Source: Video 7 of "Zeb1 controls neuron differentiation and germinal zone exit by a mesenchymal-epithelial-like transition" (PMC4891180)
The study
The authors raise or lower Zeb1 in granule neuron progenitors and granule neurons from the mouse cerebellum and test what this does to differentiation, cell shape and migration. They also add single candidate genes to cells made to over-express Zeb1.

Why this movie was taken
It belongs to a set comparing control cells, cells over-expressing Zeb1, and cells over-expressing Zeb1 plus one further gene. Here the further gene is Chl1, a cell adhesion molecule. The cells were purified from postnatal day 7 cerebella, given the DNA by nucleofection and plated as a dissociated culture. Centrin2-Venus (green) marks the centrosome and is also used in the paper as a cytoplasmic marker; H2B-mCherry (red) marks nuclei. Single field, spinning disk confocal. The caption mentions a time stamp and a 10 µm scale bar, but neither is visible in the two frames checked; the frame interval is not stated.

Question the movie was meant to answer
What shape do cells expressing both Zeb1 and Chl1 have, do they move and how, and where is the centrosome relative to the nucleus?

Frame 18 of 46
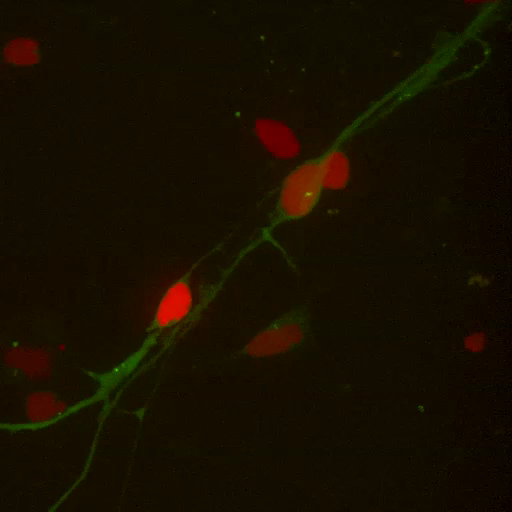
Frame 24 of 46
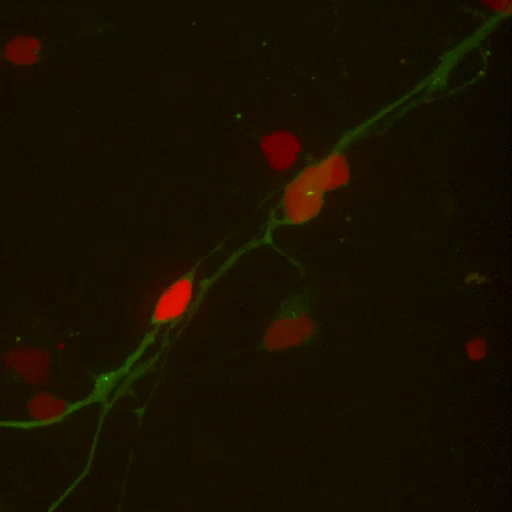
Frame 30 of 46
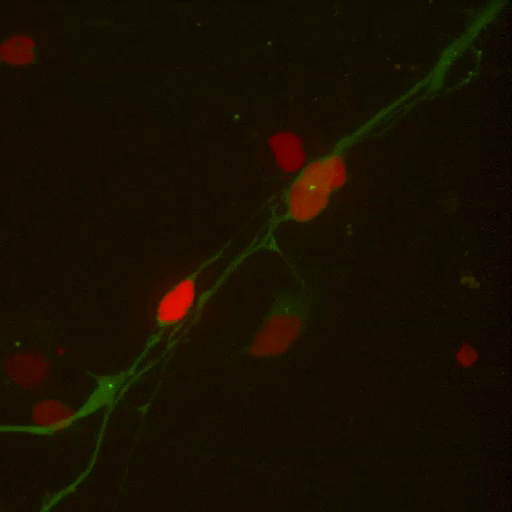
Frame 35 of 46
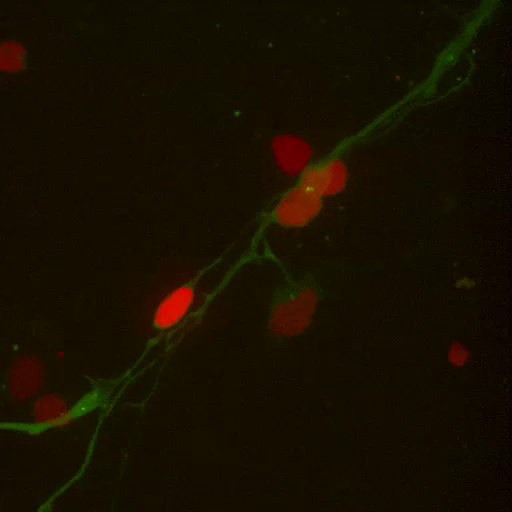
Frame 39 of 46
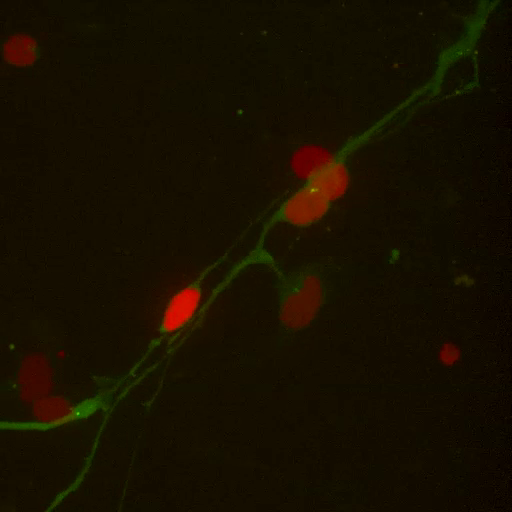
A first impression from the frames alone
The fainter cell's presumed centrosome settles on the side facing a neighbour's spike, and its nucleus swings round and indents behind it. Seen: the spike lengthens from about frame 18, and by frames 24-29 its tip reaches the fainter cell's Venus-rich edge. The Venus spots gather on that edge. The nucleus first points away (frame 30), then moves in, turns from oblique to nearly upright and shows a concave side at the spots (about frames 37-43). From frame 33 the spike becomes a thicker, curved bridge. The spots remain on the contact-facing side to the end. Known: centrosomes can polarise toward contact or adhesion sites in other cell types. Inference: contact with a neighbour's rear protrusion, perhaps Chl1-adhesive, may set this cell's polarity. Rear structures are usually thought of as passive in migration, so a trailing spike that recruits another cell would be unexpected. Coincidence, or two cells drawn to the same substrate, is possible.

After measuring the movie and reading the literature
Cell faced its neighbour's spike before touching it
In one young brain cell, the centrosome already lay on the side facing a neighbour's thin branch, with a shallow dent in the nucleus beside it, before the two cells visibly met, so the movie does not show that contact set the cell's direction.

This rests on one cell and one contact. No test of cause is possible here: there is no z-stack, membrane marker, cut or set of comparable contacts. What can be judged is the order of events, and that does not fit the first reader's idea that contact set the cell's polarity.

Seen: the dim granule neuron approaches from the lower left. By frames 21-28 a faint veil from its front meets the spike tip and the dark gap closes, and the two stay joined to the end. Most of the closing is the cell's travel: tip-to-centrosome distance falls from 136 to 58 px by frame 18, while the spike is about 42-52 px at frames 17-28 where measurable. The apparent thickening at frame 33 falls on a regular jump in the file, probably a compression refresh. The bridge later brightens but is no wider than early on.

The centrosome spots lie on the upper side from the start and are within 24 degrees of the tip direction at frames 12-22. A shallow dent, about 3 px, is already beside them at 12-14 and 21-25. It disappears around 28-33 and returns up to 5.7 px deep at 42-43.

Between those times the nucleus-centrosome distance rises from 15 to 28 px and falls to 12. During the fall the nucleus moves past a centrosome that shifts little. This resembles the two-stroke movement known in granule neurons (PMC4289176) and claimed by the source paper for this movie. That the dent is mechanical is inference.

Some measurements go against a simple ordinary step. The stretch begins close to first contact. About half of it is the nucleus backing away (8 px) rather than the centrosome advancing (9 px). The centrosome-tip offset tightens from about 15 to 5 degrees after contact, then is 40 degrees at the last frame. Contact may therefore have triggered or anchored a step in an already polarised cell; I give that about 0.20.

Controls are thin. In Video 4, without added Chl1, one cell shows a centrosome-associated dent with no visible labelled bridge, although a very dim red nucleus lies nearby, and another keeps centrosomes facing a bridge. These show that the ingredients can occur without added Chl1, no more. The whole sequence repeated in 0 of 5 movies.

Contact-stabilised centrosomes were already proposed for zebrafish granule neurons (PMC2766073). The best filing is ordinary migration meeting a neighbour, at about 0.65.

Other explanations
(a) The spike's contact sets this cell's polarity (first reader), about 0.08. For: offset tightens; the bridge lasts to the end. Against: centrosome side and a shallow dent precede contact. 1 cell.
(b) Contact anchors or triggers a step in an already polarised cell, about 0.20. For: the nucleus-centrosome stretch starts close to first contact; the centrosome then stays near the bridge end; cadherin-2 contacts are proposed to stabilise the centrosome in granule neurons (PMC2766073). Against: no adhesion or membrane marker and no uncontacted control in the same field; the centrosome is off-line at frame 46.
(c) Only apparent contact at another depth, about 0.07. For: no z-stack or membrane marker. Against: the bridge ends at the cell and bends as the cell moves, frames 33-46.
(d) Need for added Chl1: untestable here. One Video 4 cell keeps centrosomes facing a bridge without added Chl1, which shows only that the arrangement can occur without it.
(e) Compression refresh explains the abrupt change at frame 33, not the cell's motion.

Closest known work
Nearest opened: PMC2766073 (passages). Zebrafish granule neurons: centrosome position is randomised without Cadherin-2, contact with neighbours is proposed to stabilise the centrosome at the front, and paused cells joined migrating chains after contact. Same: granule neuron, neighbour contact, front centrosome. Differs: fish in vivo, cadherin-2, mutants; here one mouse cell in culture, polarised before contact.
PMC4289176 (passages): mouse cerebellar granule neurons, centrosome-then-nucleus cycle, soma sliding past adhesions. Same: order of movement. Differs: along glia, no neighbour spike.
PMC4891180 (source, passages): claims two-stroke motion for this movie.
Not opened, search summaries only: PMC5331215, PMC4522564.
Left as new: only the incidental detail that the contacted structure is a branch at another cell's rear attachment, seen once.

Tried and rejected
Minimal-cost path from spike base to centrosome was rejected because its start point left the spike. Ridge-based tip finding replaced it, ignoring frames where it visibly stopped short (5, 7-10, 23, 26, 29-32). Drift check on one debris patch was noisy, with no steady drift comparable to the cell's movement. Solidity was too coarse, so dent depth was measured; it finds the obvious dent at 41-43. It also finds weak 2 px contour irregularities away from the spots at 18-20 and 28-33, so 3 px early values are modest evidence. Video 4 dents were judged by eye, not measured. No population angle statistics: too few clear contact events.

